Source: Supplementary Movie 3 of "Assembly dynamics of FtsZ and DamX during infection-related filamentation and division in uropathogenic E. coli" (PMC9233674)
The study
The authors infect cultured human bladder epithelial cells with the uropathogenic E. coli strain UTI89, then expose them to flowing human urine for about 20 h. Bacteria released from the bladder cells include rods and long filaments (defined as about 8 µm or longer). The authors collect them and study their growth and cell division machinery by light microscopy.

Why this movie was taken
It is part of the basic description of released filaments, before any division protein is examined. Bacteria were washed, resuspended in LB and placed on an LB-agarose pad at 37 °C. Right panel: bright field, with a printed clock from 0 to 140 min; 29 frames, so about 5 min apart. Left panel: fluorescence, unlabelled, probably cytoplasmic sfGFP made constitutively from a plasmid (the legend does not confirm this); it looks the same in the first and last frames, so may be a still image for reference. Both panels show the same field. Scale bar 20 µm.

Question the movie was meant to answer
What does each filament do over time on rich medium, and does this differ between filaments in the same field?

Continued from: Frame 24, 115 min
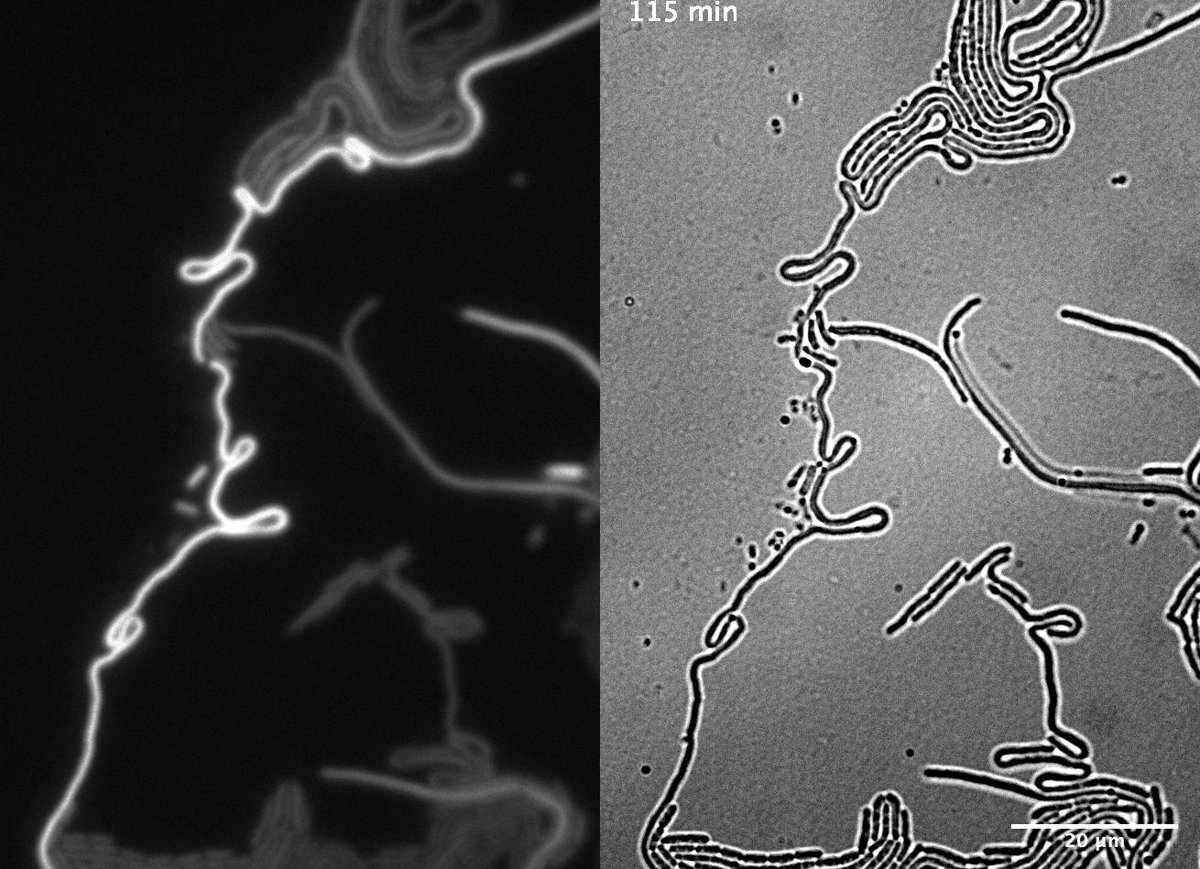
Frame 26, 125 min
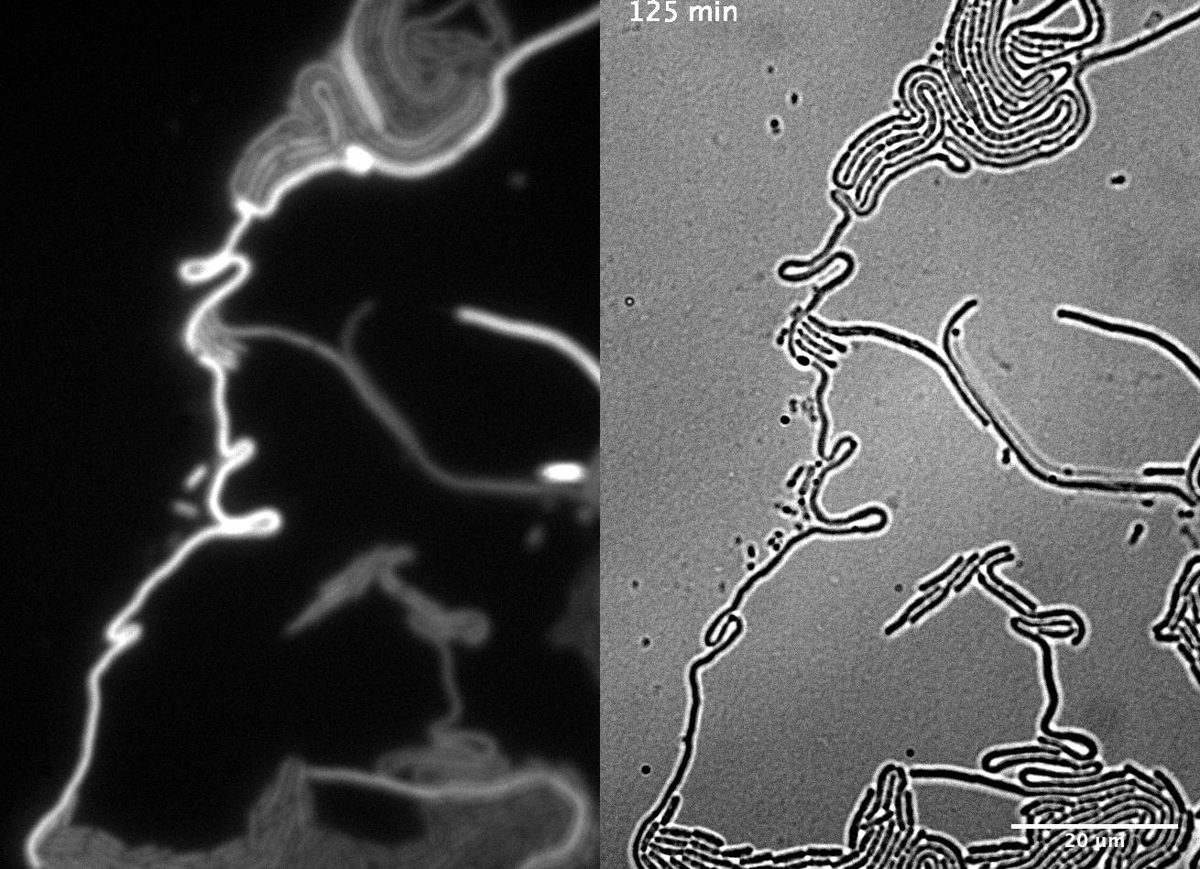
The original 25 µm filament continues to revert by piecemeal septation. The arm curving round its first loop, whose other ends had already parted, breaks again: a notch at 120 min becomes a free end by 125 min. The hairpin near its other end gains another break by 120 min, and only the straight stretch between the two still looks continuous. Its free-end arm has become a bundle of overlapping short cells, because the daughters keep elongating after they separate.

The former rod advances its free tip about 4 µm, so its small gain by 115 min was not an arrest. The short cells at its root line up as they lengthen, a packing that growing rods adopt when crowded, and they bow the chain's upper end outward.

The coils, now cut into many short cells, flatten the bend in the chain's upper arm by pushing it sideways. A stretch inside them widens and turns pale in bright field but stays bright in fluorescence, so it has probably lost control of its width while keeping its cytoplasm. The chain's lower half no longer lengthens. Its loops tighten in fluorescence, which runs about 5 min ahead of bright field, so it may be shrinking again. The pale filament beside the paired one remains an empty-looking ghost, consistent with lysis.

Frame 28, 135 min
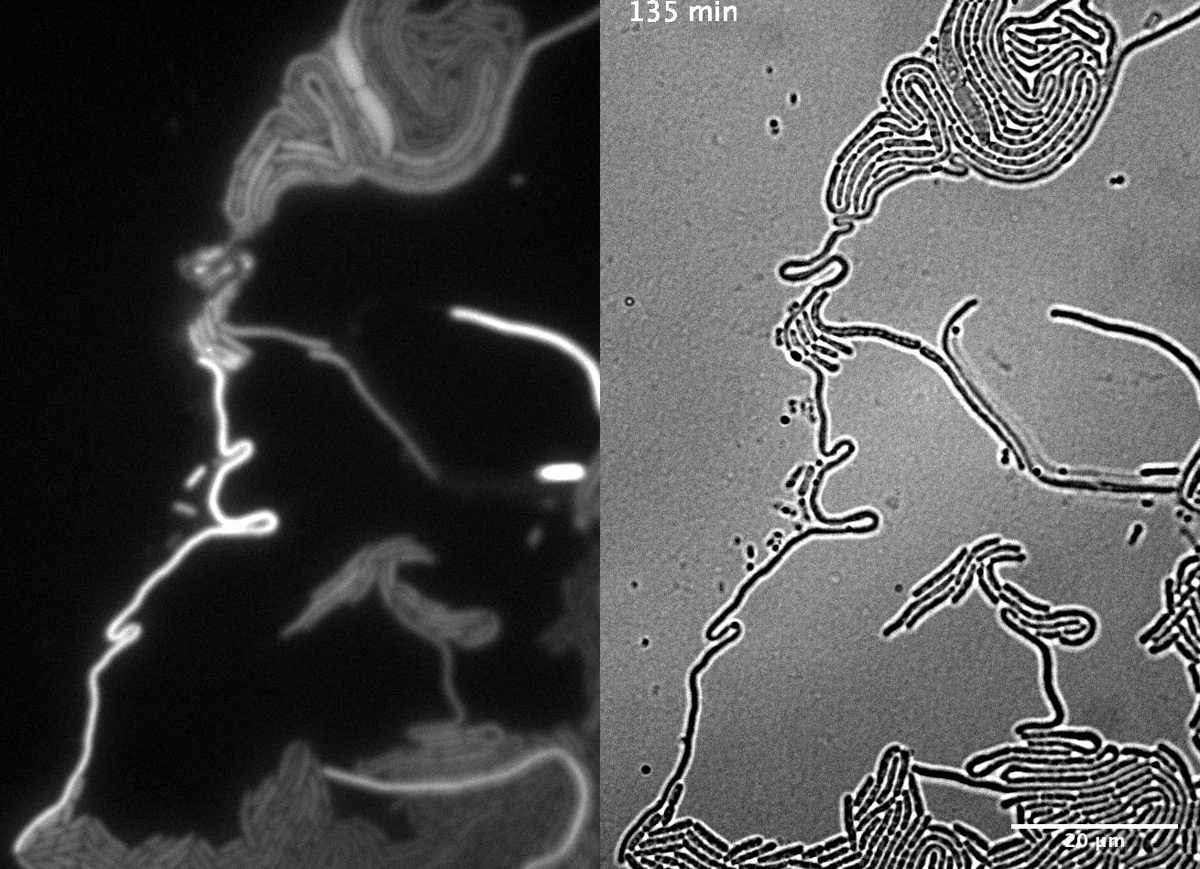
The long chain's upper cell abruptly loses its cytoplasm, most likely by lysis. Its fluorescence is intact at 130 min, but by 135 min only patches remain in its hairpins and the bright arm around the coils has gone. The lower half stays bright, and the loss stops at or near the midway gap beside the fan, which strongly supports separate cells. Its wall still looks dark in bright field because that panel lags by about 5 min. The curled filament beside the ghost also fades almost completely by 130 min, suggesting another leaking cell. Bleaching or defocus would not spare their neighbours. Growth stress may have breached the envelope, but the cause is not visible.

The chain's lower half shortens at the same time: its outermost fold loses about 7% of its path by 130 min and its loops close, so it too may have lost turgor, though it keeps its fluorescence. Inside the coils, two swollen cells widen to about twice their neighbours' width while still holding reporter.

Meanwhile, the former rod divides again: a notch at 130 min becomes two overlapping ends, while its free tip advances about 6 µm. The original 25 µm filament's first loop is now several parallel short cells.

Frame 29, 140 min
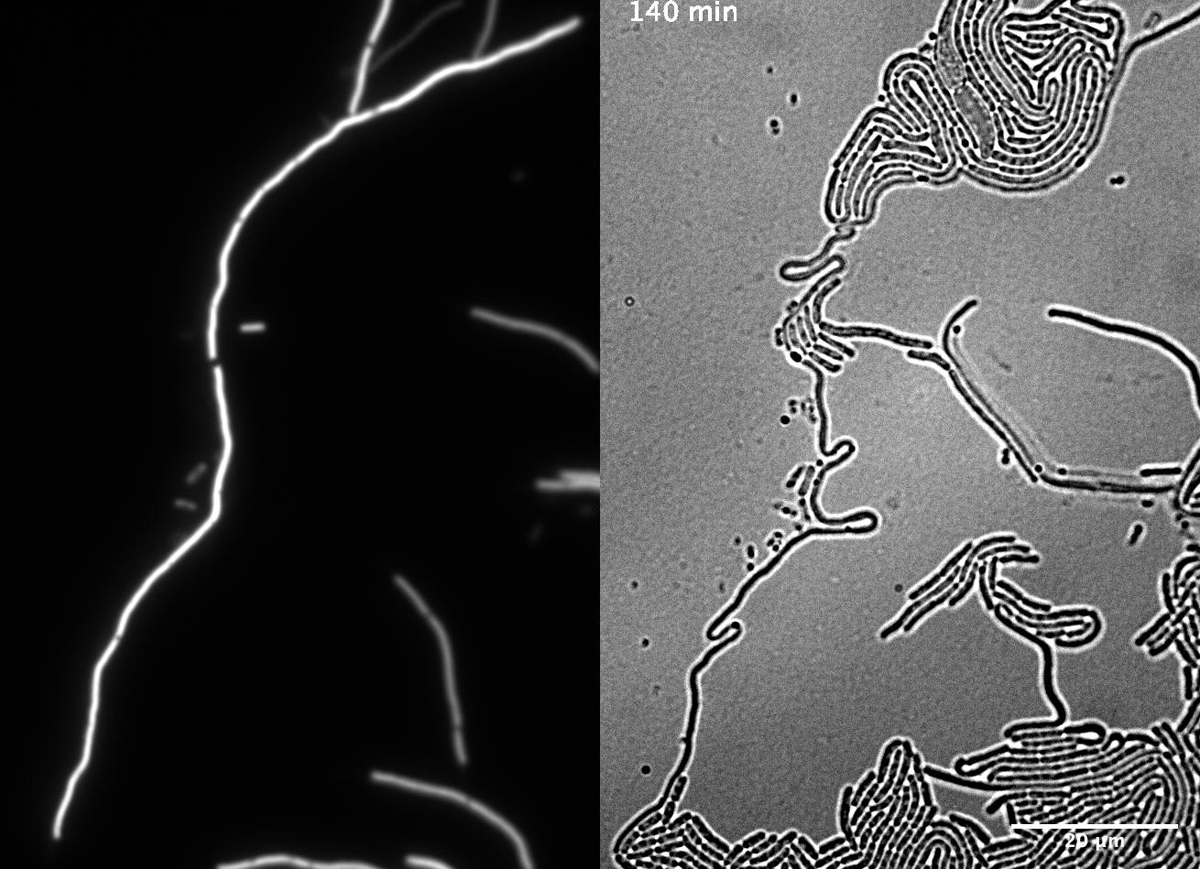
The long chain's upper cell now turns pale in bright field, along its hairpins and the arm around the coils, while the lower half stays dark. That confirms it lost its cytoplasm, most likely by lysis, and that a septum or separate envelope at the midway gap protected its neighbour. The fluorescence has returned to its time-zero view, so the bright chain there is no recovery; the earlier lead over bright field explains why it ran out first.

The former rod's latest division also appears in bright field as two overlapping ends, while the original 25 µm filament's daughters lengthen in their bundle and the segment behind its first loop stays continuous.

Set against the starting view, fates clearly differ: the rod made short cells and filaments, the 25 µm filament reverted piecemeal, and the chain's lower half mostly folded. Rich medium therefore permits regrowth without ensuring division or survival; why the filaments differ is not visible.

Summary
Filamentous *E. coli* elongate by inserting wall along their sides, and they revert to short cells only when septa succeed. On LB most cells elongated first: over 0–60 min the rod grew from about 3.2 to 8 µm and the 25 µm filament to about 43 µm. Probably because drag resisted sliding, compression buckled the long chain by 10–40 min and threw its neighbour into loops, then coils by 100 min.

Division began at 45 min in a field-edge filament, followed by others at 65 and 75 min. The 25 µm filament released its end by 90 min, then split at its apex, first loop, arm and far hairpin by 115 min. The rod shed its first daughter by 100 min, and the coils became many short cells. The chain stopped growing by about 60 min, shrank at 75–80 min with temporary gaps in its cytoplasm, partly recovered, and shrank again by 130 min. Its upper cell lost its cytoplasm at about 135–140 min. One paired filament's daughter turned pale by 95 min, and the other filament lysed between 105 and 110 min.

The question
Largely yes: filaments in the same field clearly differ. At 0, 60, 90 and 115 min, the 25 µm filament elongates, then reverts piecemeal. At 60, 80 and 140 min, the chain stalls, shrinks and half of it empties, which fits the authors' legend of one non-viable long filament among reverting ones. The filament above the paired ones moves its visible end only about 1 µm in 140 min, though growth outside the field cannot be excluded. Paired filaments show that growing and dividing does not guarantee survival.

The movie does not explain why, nor give reliable frequencies: few cells are followed whole, several leave the field, bright field can miss septa, and FtsZ and DNA are unlabelled.

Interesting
The rod grew about sixfold, to roughly 19 µm by 95 min, before clear separation, so short length at release may not mean division-competent. I am confident of the elongation, less of when septa formed. Membrane dye and labelled FtsZ in many released rods would test this.

The chain shrank and re-swelled well before part of it emptied, which suggests unstable turgor or a leaky envelope. Confidence is moderate, since only shape, density and gaps report it. A membrane-potential dye and an osmotic shift would test it. The slow cells also stay bright while growing ones dim, as in the paper's other long non-viable filament; dilution explains much of this, but reporter burden could slow growth. A chromosomal reporter would separate these.

Cytoplasm loss stopped at or near the midway gap, so a septum or separate envelope probably protected the neighbour. Another of the paper's movies supports this: a filament widens, bursts between 110 and 115 min, and leaves an end segment intact until 120 min. The swollen cells in these coils may be at that earlier stage. Propidium iodide, softer agarose and reduced illumination would test rupture, mechanical stress and phototoxicity.

